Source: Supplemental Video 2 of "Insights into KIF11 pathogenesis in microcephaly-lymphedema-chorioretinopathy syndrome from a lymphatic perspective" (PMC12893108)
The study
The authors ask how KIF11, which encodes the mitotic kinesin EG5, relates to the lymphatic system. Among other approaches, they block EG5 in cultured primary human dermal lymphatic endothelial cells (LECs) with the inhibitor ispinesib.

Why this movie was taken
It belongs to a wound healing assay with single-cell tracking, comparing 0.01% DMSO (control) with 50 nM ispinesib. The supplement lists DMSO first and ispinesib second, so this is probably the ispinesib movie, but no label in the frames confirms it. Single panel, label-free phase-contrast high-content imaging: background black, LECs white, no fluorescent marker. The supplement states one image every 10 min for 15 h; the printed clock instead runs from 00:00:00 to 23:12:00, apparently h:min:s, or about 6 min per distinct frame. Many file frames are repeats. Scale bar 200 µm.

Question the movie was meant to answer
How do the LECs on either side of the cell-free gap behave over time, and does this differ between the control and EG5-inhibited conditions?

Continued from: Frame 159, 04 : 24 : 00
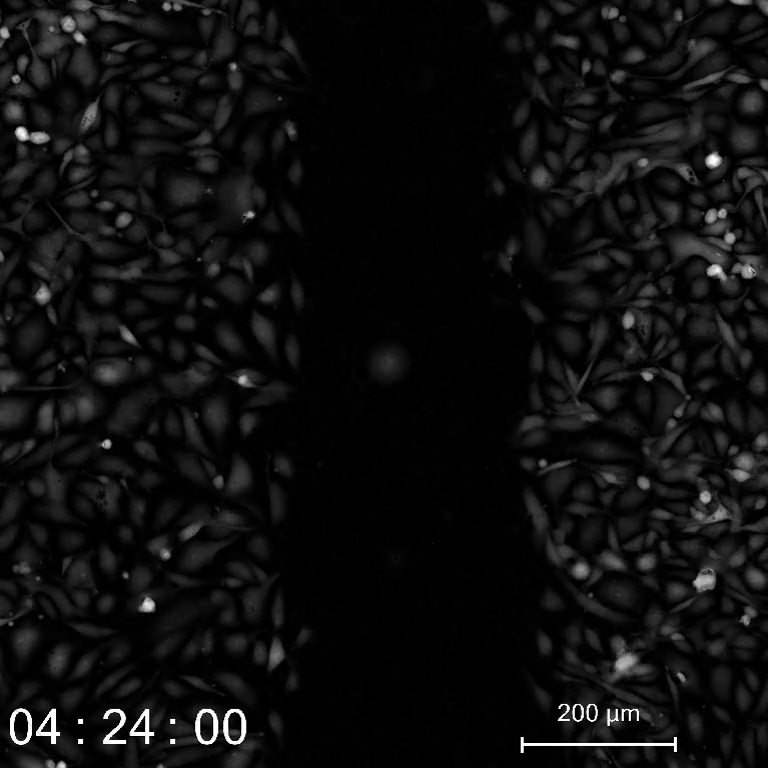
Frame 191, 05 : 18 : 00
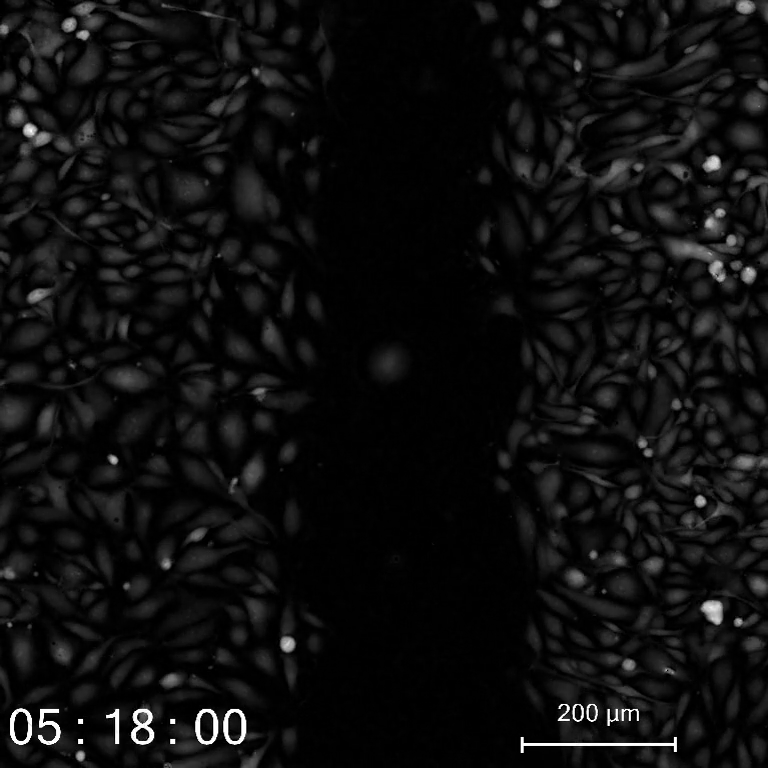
The two LEC sheets keep closing the gap at a similar pace: most edge cells gain another 10-25 µm, leaving roughly 205-275 µm between fronts that remain largely continuous, which fits sustained traction and junctional coupling.

One spindle-shaped cell at the margin thickens from about 04:42 and is round by 05:00, about 20 µm wide, and stays so. This suggests mitotic entry within the front, though loss of adhesion is possible. At the opposite edge, a cell thickens by 04:42 and appears as two small touching bodies by 05:06, which are no longer compact and paired by 05:18. This is another division candidate, but overlapping neighbours could mimic it. A completed bipolar division would again argue against full EG5 block in that cell.

The body I called a star-shaped cell or clump now looks like a clump: it loosens, shows two round bodies at 04:48, then mostly flattens. The broken-rimmed body keeps switching between pitted and lobed forms while shifting about 40 µm, favouring blebbing, weakly attached cell(s) that may be dying.

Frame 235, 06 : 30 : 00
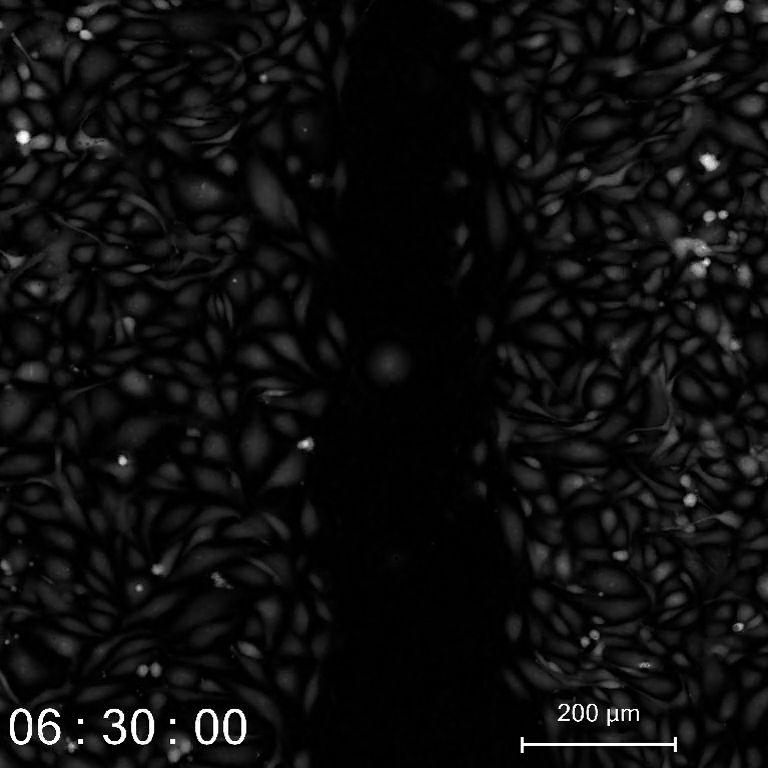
The LEC sheets keep closing the gap, and several rounded cells now complete what looks like ordinary division. At the margin, the cell that was round by 05:00 splits by 05:30 into two equal, touching bodies that dim into the layer by about 05:48, so it stayed round for only about half a clock hour. In the opposite layer, one round cell becomes two touching bodies by 05:24 that then part and dim; another, round at 06:06 and 06:18, is a pair by 06:30. Such brief rounding followed by equal pairing suggests bipolar spindles and cytokinesis rather than EG5-dependent arrest. Without a DNA marker this is not proof, but the repeated sequences favour control conditions or incomplete EG5 inhibition.

Edge cells gain roughly 15-35 µm, leaving about 140-235 µm. A few small cells on one side pull ahead of their neighbours, probably through weaker junctional coupling, although thin connecting lamellae might be unresolved.

The broken-rimmed body jumps about 100 µm between consecutive frames at 05:48 and 05:54, appears as two smooth round bodies at 06:00, then leaves view. That speed favours a loosely attached pair of cells being carried away; its recurring broken rim is probably a phase artefact of thick cells and need not mean death.

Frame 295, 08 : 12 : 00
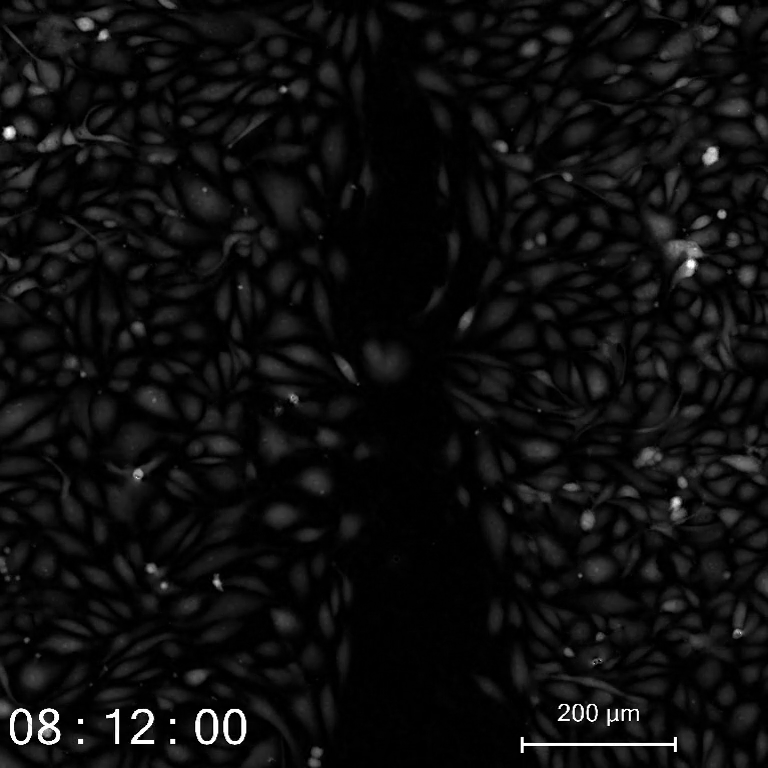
The LEC sheets keep migrating, and cells at both margins now elongate toward the isolated disc in the gap. Behind one stretch of front, neighbouring cells fan back from a focal point that faces it, which suggests leader-like traction transmitted through junctions, though crowding could also align cells. The small cells that had pulled ahead now elongate into a curved strand joining this fan. They are therefore probably still connected, weakening my 06:30 idea of loose coupling; the dark space behind them may be thin lamella. The gap narrows to roughly 60-210 µm.

Rounded cells still appear to divide: one behind this front, single at 08:00, is a pair by 08:06 and is parting by 08:12. Near the disc, an elongated cell at each margin thickens from about 08:00, as cells entering mitosis do. A pair seen at 06:30 has also disappeared into the flat layer. These sequences again fit bipolar mitosis and argue against complete EG5 block in those cells, without identifying the treatment.

The disc keeps its place and its width of about 50 µm until a small front cell reaches it at 07:54. By 08:12 that cell overlaps it, so it looks two-lobed; this is contact, not division of the disc. The disc could be a flat adherent cell or a body lying slightly out of the cell plane.

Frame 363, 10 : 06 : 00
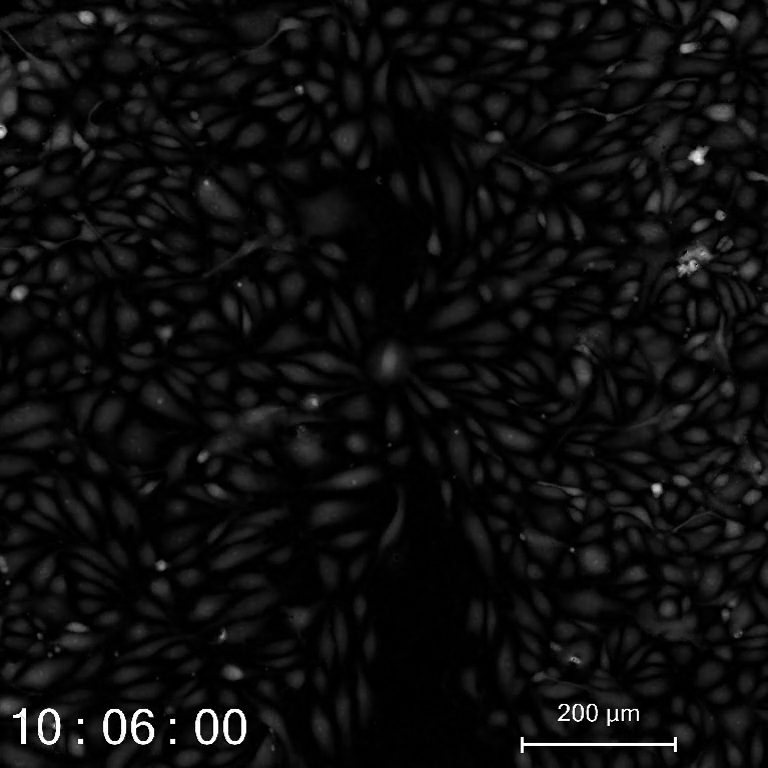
The two LEC sheets have met, so closure is changing from migration into open space to the joining of opposing fronts. Contact occurs first around the isolated disc, between about 09:06 and 09:30, and a second stretch also bridges at one end of the field. A small pocket and a wedge about 110-150 µm wide remain open. Where fronts touch, VE-cadherin junctions probably form and suppress protrusion, as in other endothelia, but no junctions are resolved here.

Elongated cells from both sides now point at the disc from all around it. The small cell that overlapped the disc brightens within its outline, stretches toward the open wedge by 09:12 and has emerged by about 09:36, while a second bright core, probably another cell, lies within the outline at 10:06. One cell dividing there is an alternative. Cells can therefore cross over or under the disc, which may anchor traction or simply mark where the fronts converge.

The two thickened margin cells become pairs by 08:18-08:24, again fitting bipolar division. Deep in the layer, a bright clump turns pitted and ragged between 09:48 and 10:06, suggesting blebbing or death. In the companion movie at this time the gap is still about 230-275 µm wide and smooth round cells remain single for hours, as expected of EG5 block, so the closure and brief mitoses here fit the control condition.

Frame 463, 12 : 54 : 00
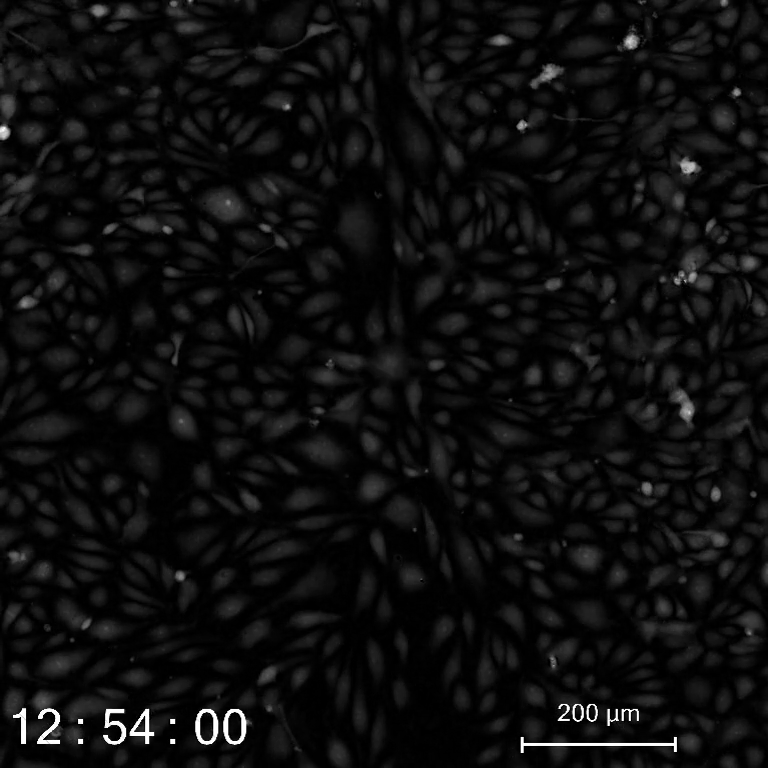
Sheet movement is now slowing where the LEC fronts have joined, while the remaining wedge zips shut. The meeting point advances roughly 120 µm down the wedge, whose darkest remaining space is about 45-75 µm wide, though unresolved lamellae may already cross it. Movement has not stopped behind the joined stretch: cells there still drift about 20-30 µm toward the seam in nearly three hours, or 7-10 µm per hour, against roughly 25-40 µm beside the wedge and about twice that pace early in closure. This gradual slowdown fits contact inhibition as new junctions damp Rac-driven protrusion, with crowding as an alternative.

Many seam cells now lie lengthwise along it. The disc loses its bright core by about 11:30, probably as the overlapping cell moves on or flattens, and the radial array around it loosens.

The joined layer is also proliferating: beside the seam a cell rounds at 11:36, becomes two equal bodies by 11:54 and has dimmed into the layer by 12:06. So brief a rounding argues against EG5 block in this cell. The ragged deep clump breaks into separate small bodies by 11:54, favouring apoptotic fragmentation of some cells. In the companion movie a space about 160 µm wide is still open at this time, so closure here is faster as well as nearly complete.

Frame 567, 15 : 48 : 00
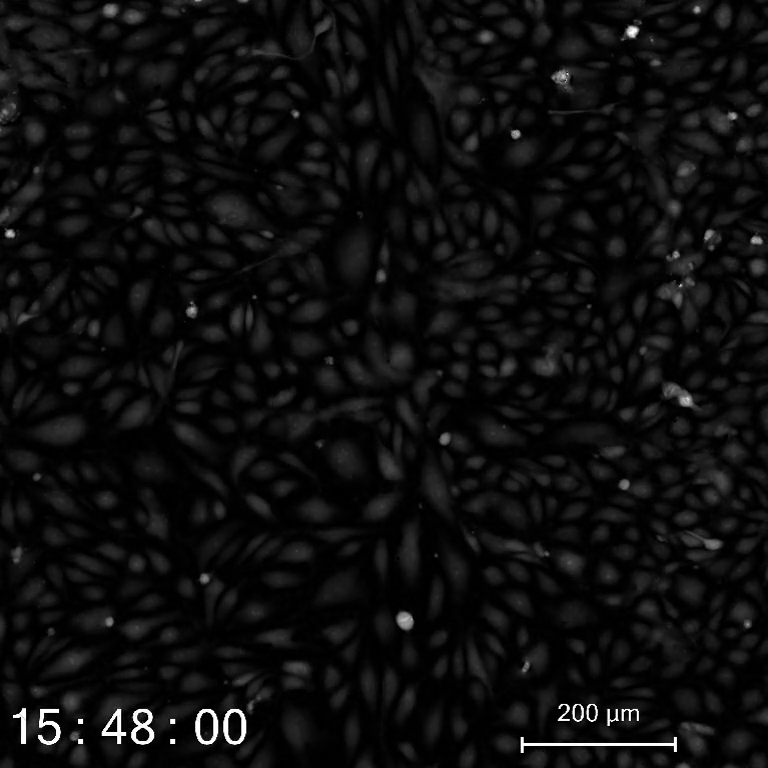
The two LEC sheets have now joined along the whole visible seam, and the former wedge loses its distinct cell-free space by about 14:18-14:48. Elongated cells occupy it, although phase contrast cannot show whether their junctions are sealed. Movement then becomes rearrangement: a very broad, flat cell glides about 40 µm lengthwise beside the seam, and cells behind the stretch that joined first now drift only about 5-11 µm toward it in three hours, while those along the former wedge still close in by about 20 µm. Traction is probably no longer directed toward free space.

Where the isolated disc stood, a more sharply defined, rounded body appears, with neighbours curving around it. It may be the disc taking its place as a living cell in the sheet, or a cell that has moved onto the spot.

From about 15:06 a seam cell thickens, and by 15:48 it is round and about 22 µm wide, so mitotic entry is likely but arrest cannot yet be judged. Two smaller round bodies last over two hours. EG5-dependent arrest is possible, but their size also fits extruded or dying cells. They are exceptions here, whereas in the companion movie dozens of smooth round cells stand above the layer at this time, which fits EG5 block there and control conditions here.

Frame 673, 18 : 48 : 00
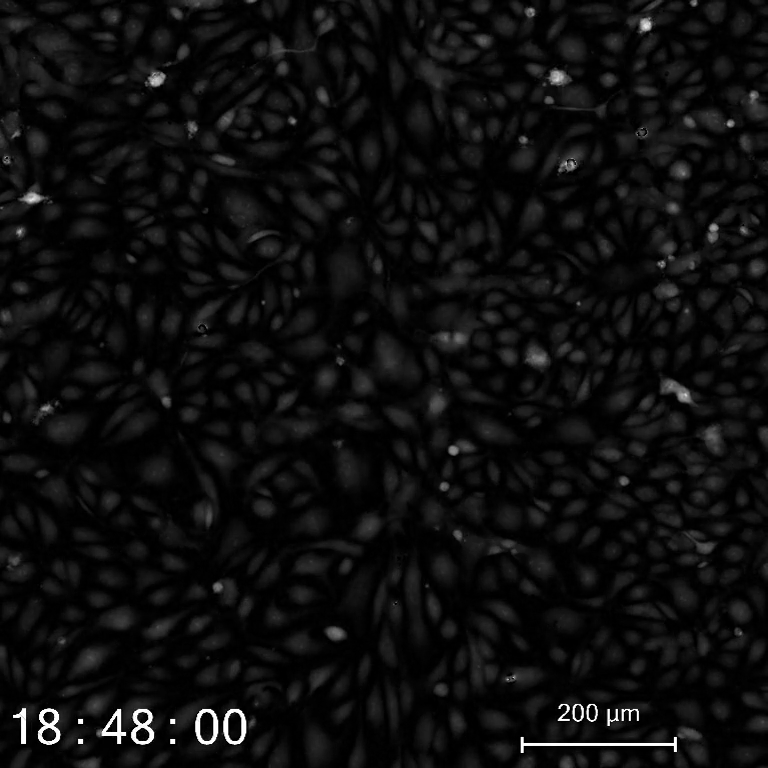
The joined LEC sheet is still proliferating, and the seam cell now resolves my open question about arrest: it divides. Its single round body becomes two similar-sized, touching bodies by 16:12-16:18, and by 16:48 both have dimmed into the layer. About 65 clock minutes pass from its first thickening to the split, which fits a bipolar spindle, cytokinesis and daughters re-spreading, and argues against effective EG5 block in this cell. Another cell thickens by 18:18 and is compact by 18:48, so it may be entering mitosis. Together with the earlier divisions these favour control conditions.

The small round body beside the seam, about 13 µm wide, elongates around 16:54-17:12 beside a flat neighbour and then rounds up again, so it is still mechanically active; extrusion or weak attachment fits better than arrest. A second small round body deeper in the layer shrinks and breaks into unequal specks between about 16:42 and 17:12, which fits apoptotic fragmentation rather than division into equal daughters. New ragged clumps elsewhere suggest some further death or debris settling.

Cells along the stretch that joined first mostly keep their places, and the body at the disc's place moves little, while those along the former wedge still drift about 15-20 µm, so the sheet remains in slow rearrangement.

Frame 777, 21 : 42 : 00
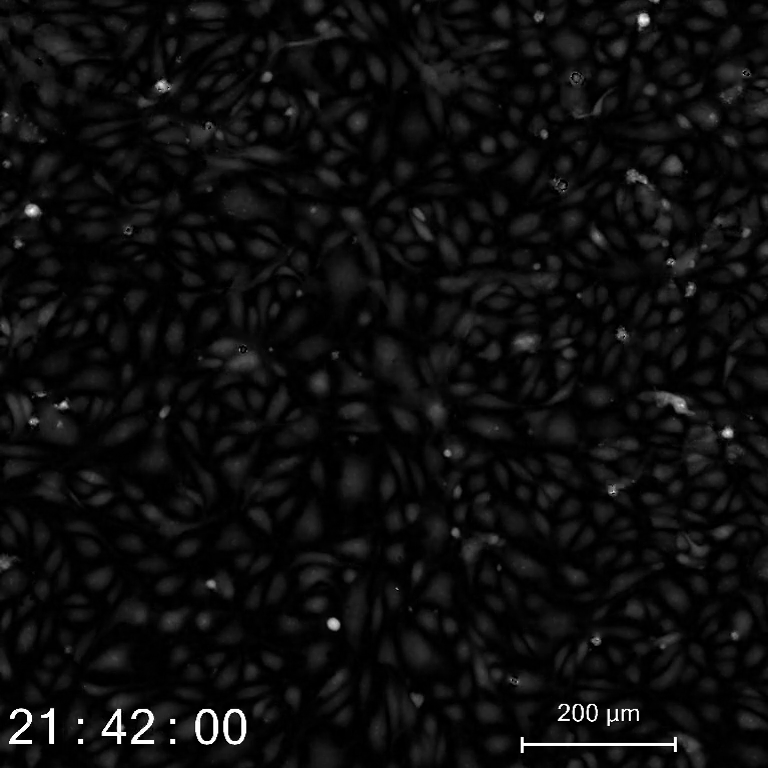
The joined LEC sheet is settling into slow rearrangement, while one rounded cell now breaks the pattern of brief mitoses. The cell that was compact at 18:48 narrows from an oval to a bright, smooth sphere about 17 µm wide and is still single at 21:42. That is nearly three clock hours, or about five if frames were 10 min apart. Mitotic arrest, as EG5 block would produce, is possible, but its shrinkage also fits extrusion or death. One cell does not overturn the earlier apparent divisions, though my suggestion of simple mitotic entry is weaker.

Large, flat cells along the seam barely move, whereas the tightly parallel cells in the former wedge become broader and less aligned, probably as directional traction fades. To one side, a cell thickens around 20:12-20:42 and flattens by 21:12, so rounding there is reversible.

A ragged clump appears by 20:12 and persists, and another appears by 21:42. Local death or settling debris could explain them; neighbours show no new gap.

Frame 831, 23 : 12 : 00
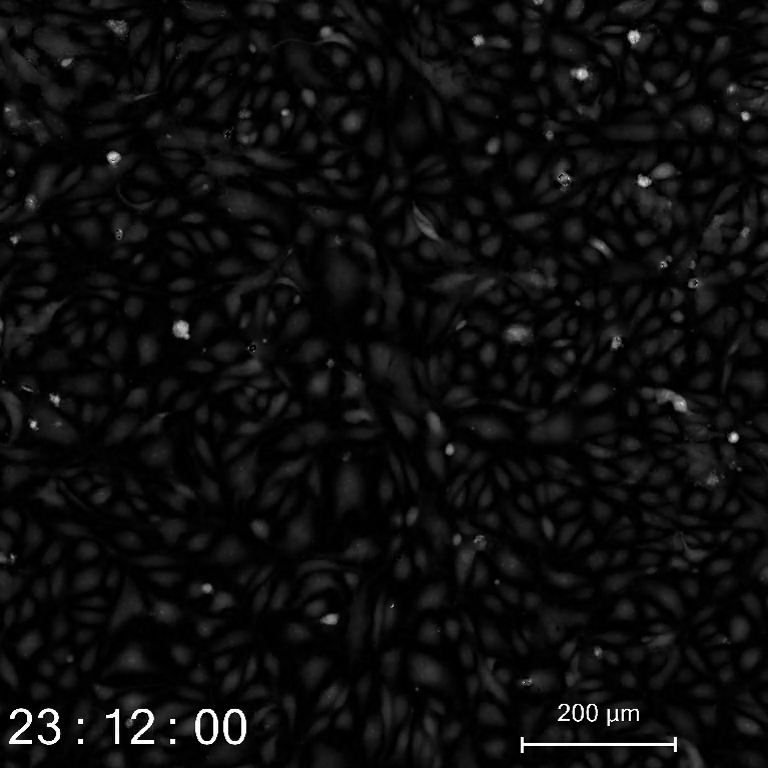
The joined LEC layer stays intact while individual cells keep rounding and flattening above it. Broad seam cells shift only about 10 µm, no gap reopens, and the small round body beside the seam persists, still favouring extrusion or weak attachment.

The long-rounded sphere stays single until 22:54, then dims and draws out into a teardrop by 23:12. That exceeds four clock hours without a visible pair, so delayed mitosis followed by slippage is possible, but so is a weakly attached or dying cell regaining a foothold. Elsewhere, a possible pair at 22:54 fades into the layer by 23:12, another tentative division candidate. A thick, elongated cell appears by 22:12, compacts within about 12 min and remains round. A knobbly clump appears by 23:00 and compacts by 23:12, either blebbing locally or carried in.

Overall, both margins advanced, met and slowed together, with repeated brief, apparently bipolar divisions. The companion movie closes more slowly and accumulates round cells that stay single for hours, the expected effect of EG5 block. By that comparison this is most probably the DMSO control, despite the order of the supplement.

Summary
LECs close the gap by spreading, then moving as two coupled sheets, probably through lamellipodial traction at the edge with junctional pull and crowding behind. At 00:00, many cells are rounded or piled up beside a roughly 500 µm gap. By 01:06 most have flattened, probably as integrin adhesion overcomes cortical tension. Both fronts then advance together at about 22-25 µm per clock hour each. They first meet between 09:06 and 09:30. At 10:06 a pocket and wedge remain, and by 14:18-14:48 no distinct cell-free space is left. Directed movement fades gradually rather than stopping on contact: cells behind the first joined stretch still drift 20-30 µm between 10:06 and 12:54, then only 5-11 µm in the next three hours, consistent with contact inhibition or crowding. The layer stays intact to 23:12. Throughout, cells round for roughly 20-65 clock minutes, become equal pairs and flatten, suggesting ordinary division; a few bodies fragment, probably dying. Speeds depend on the clock; its 6 min steps match the 233 distinct frames, whereas 10 min for 15 h does not.

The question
Largely answered by setting this movie beside its companion. Here LECs on both sides spread (00:00-01:06), advance together (01:30-08:12), meet (09:06-10:06) and remain joined (from about 14:48). In the companion, each front advances at only about 14-16 µm per clock hour, roughly 230-275 µm remain open at 10:06, and a clear gap is still present at 15:48. Smooth round cells accumulate there and stay single: about 60 were followed for over four hours, against about 12 here, as expected when EG5 block leaves cells with monopolar spindles. This movie is therefore most probably the DMSO control and the companion the ispinesib condition, the reverse of the order in the supplement, although neither is labelled. Slower closure under ispinesib agrees with blood-vessel endothelial cells, whose wounds closed 36% rather than about 90% in 18 h at a higher dose (PMC3926828). EG5 block thus seems to delay rather than abolish LEC closure, but this rests on one field per condition. Lost divisions, rounded cells burdening the sheet and weaker interphase migration cannot be separated.

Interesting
First, an isolated disc about 50 µm wide hardly changes for seven hours, yet as the fronts arrive LECs from both sides point at it, far more radially at 09:06-10:06 than around arbitrary places in the layer, and small cells pass across its outline. It could offer anchorage, secreted matrix or a chemical cue; converging fronts could produce the same pattern, and the disc may be a flat cell or an out-of-plane body. Confidence is high for the pattern and low for the cause. Placing single LECs, fixed cells or matrix-coated beads in gaps would test this.

Second, very broad, flat cells persist among small neighbours, including near the seam at 23:12. They might be polyploid, senescent or simply well spread; since this is probably the control, drug-induced slippage is an unlikely cause. Confidence in ploidy is low. DNA content, lamin and β-galactosidase staining in both conditions would distinguish these.

Third, one sphere stays single for over four clock hours (18:48-22:54), then dims and draws out, while other rounded cells become pairs quickly. Such a cell is rare here but common in the companion movie, so even control cultures contain rounded cells that could be miscounted as arrested. Spontaneous mitotic delay, extrusion or death could explain it. Confidence is low; live H2B, tubulin and caspase reporters would decide.

